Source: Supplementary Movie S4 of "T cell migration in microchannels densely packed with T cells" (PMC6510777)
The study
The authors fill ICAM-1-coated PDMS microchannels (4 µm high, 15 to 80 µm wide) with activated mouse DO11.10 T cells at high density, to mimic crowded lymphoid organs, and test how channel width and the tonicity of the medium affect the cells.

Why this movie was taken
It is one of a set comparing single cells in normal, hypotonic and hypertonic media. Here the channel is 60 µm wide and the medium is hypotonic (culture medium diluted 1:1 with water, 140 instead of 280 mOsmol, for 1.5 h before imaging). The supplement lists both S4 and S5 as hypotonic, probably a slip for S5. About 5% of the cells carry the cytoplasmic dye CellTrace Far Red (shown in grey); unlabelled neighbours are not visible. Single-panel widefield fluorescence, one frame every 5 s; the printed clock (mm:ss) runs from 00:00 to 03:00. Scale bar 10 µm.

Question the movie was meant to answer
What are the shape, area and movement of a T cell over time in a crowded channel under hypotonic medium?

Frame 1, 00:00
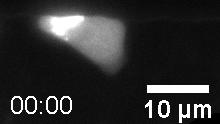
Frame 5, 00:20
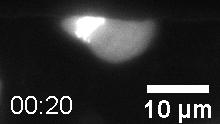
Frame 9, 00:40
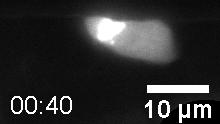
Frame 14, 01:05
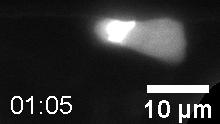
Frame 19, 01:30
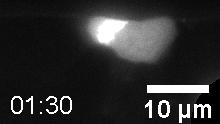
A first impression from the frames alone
Side bulges form one after another at the leading corner and stay nearly fixed in the channel while the cell crawls past them. Seen: the first channel-facing bulge stays within about 1 µm of the same place along the channel from 00:00 to 00:25 while the rear advances several µm, so the bulge passes from the front to mid-body. A second lobe appears at the leading corner at 00:25, with a notch between it and the first, and the flank is bulged at mid-body by 00:50. A third forms at 00:55–01:00 and then moves rearward. Births are about 30–35 s apart, but there are only two visible births. Established knowledge: in crawling Dictyostelium, protrusions can travel from front to rear as curvature waves that are nearly stationary on the substrate. Inference: this T cell may push on the crowd with bulges lodged in gaps between neighbours, which would give traction at its sides. Alternatively, fixed neighbours simply mould a passing soft cell.

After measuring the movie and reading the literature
Some side bulges stay put while T cells pass
In films of three T cells squeezing through crowded channels, some side bulges stayed nearly in place for 15–60 seconds while the cell slid past, as is known for crawling amoebae, but in the cell first examined only one of four tracked bulges did so.

A T cell crawling along the wall of a crowded channel leaves one side bulge behind in place, but 3 of its 4 tracked bulges do not stay. The tests that would name the cause, an uncrowded channel, labelled neighbours and an actin or force reporter, cannot be run here.

I traced the cell outline and located curvature peaks on the channel-facing flank. The first bulge lies at 17–19 µm from 00:00 to 00:30 while the rear advances from 6.2 to 12.5 µm. Its drift is under 0.02 µm/s at three thresholds, against 0.18 µm/s for the rear. It passes from the front towards mid-body. Its identity in the first three frames is uncertain, since one corner becomes two peaks.

The next two differ. The leading corner is visible from 00:10 and travels slightly faster than the rear (0.136 against 0.090 µm/s). The mid-body bulge at 00:50 is a separate, weak feature. The third lobe slides backward almost 4 µm in 15 s. When the cell retreats, the flank goes with it. A train of fixed bulges every 30–35 s is not supported.

Stationary episodes recur in the two other cells. With neutral linking, 2 of 3 tracks are stationary in S3 and 5 of 6 in S5, giving 8 of 13 over three cells; with linking that favours moving bulges, 5 of 10. The clearest is in S3, where a shoulder stays at 30.6–32.3 µm while the centroid moves 7 µm and a dim new front spreads beyond it; cell-frame linking loses that track. Tracks within a cell are not independent, and one cell per condition says nothing about tonicity.

The simplest account is established amoeboid behaviour. In Dictyostelium, curvature peaks form near the front and remain stationary on the substrate at the sides; lateral projections do the same. In T cells in matrix, widened front regions move rearward and side protrusions are thought to anchor. What remains new is only the setting, a crowd of T cells.

Whether the bulge pushes, adheres or is moulded is untested. Neighbours are unlabelled; a faint one moves, and glare hides the contact line. ICAM-1-coated surfaces are possible anchors too.

The paper reports area, circularity and velocity only. Fig. 5A shows this cell at 30 s intervals without remark on its flank. The available supplement shows movie legends only.

Verdict: one real stationary bulge in S4, similar episodes in two other cells, a new case of a known kind.

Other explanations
1. Passive moulding by neighbours (about 25% as main cause; may coexist). For: packing 0.89; a faint neighbouring patch moves up against the S4 flank in frames 14–18 as the flank changes. Against: nothing decisive. That patch moves, so the crowd is not a fixed mould, but a bulge could still be held by a temporarily still neighbour. In S5 faint outlines exist but glare hides the contact line.
2. Geometry of a tilting, rounded flank (about 15%): the most curved point can stay or jump without a real structure. For: bulge 1 is shallow (0.24–0.30/µm in frames 3–7), frames 8 and 12 have no robust mid-flank peak, and outcome depends on linking frame. Against: bulge 1 persists over three thresholds; the S3 shoulder is sharper (0.29–0.48/µm, frames 6–10).
3. Active side traction: compatible with stationary episodes, untested; it is one reading of the best explanation, not a separate probability.
4. Stage drift: unlikely. Wall within about 0.5 µm in frames 7–20. In frames 1–5 registration failed, but bulge and rear of one cell separate, which drift cannot cause.

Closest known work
Nearest: PMC3305346 (opened, passages), Cell Shape Dynamics: From Waves to Migration. Same: curvature peaks arise near the front and are stationary relative to the surface at the sides as the cell passes. Differs: Dictyostelium on open surfaces, 26 cells, contact measured. What is left as new: only the setting, activated T cells in a T cell-packed channel, in three cells.
PMC3770602 (opened, passages). Same: lateral projections stay stationary on the substratum as the cell advances; recalls earlier swimming work where they stay stationary in the medium and argues they are not paddles. Differs: Dictyostelium, uncrowded.
PMC9090490 (opened, passages). T cells in 3D matrix: cycles of about 100 s, front widens, widened regions then move rearward, possibly paddle-like; lateral protrusions likely anchor. Differs: matrix, not a cell crowd.
PMC2276041 (opened, passages), review citing neutrophil lateral 'footholds' and constriction rings in matrix.
PMC12889812 (opened, passages), preprint: leukocyte traction on and expansion against epithelial neighbours. Differs: neutrophils; no stationary side bulges in the passages.

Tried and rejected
Background correlation to track unlabelled neighbours in S4: the box held fixed printed text and cell halo, so near-zero shifts mean nothing. Automatic tracking of the faint patch was pinned to scale-bar text; only images were used. Flank-profile shifts at lags 3 and 5 jumped between solutions on a nearly straight flank; only the clear lag-1 retreat is used. Linking in the lab frame alone favours fixed bulges, so all three linking frames and three thresholds were counted with both cell ends excluded. That run replaces the earlier one, whose output was cut off and whose end exclusion was one-sided. Periodicity was not fitted: too few events. DiI/PIV movies S1, S2, S6–S9 were not opened; by their legends they are DiI fluorescence/velocity-vector overlays.

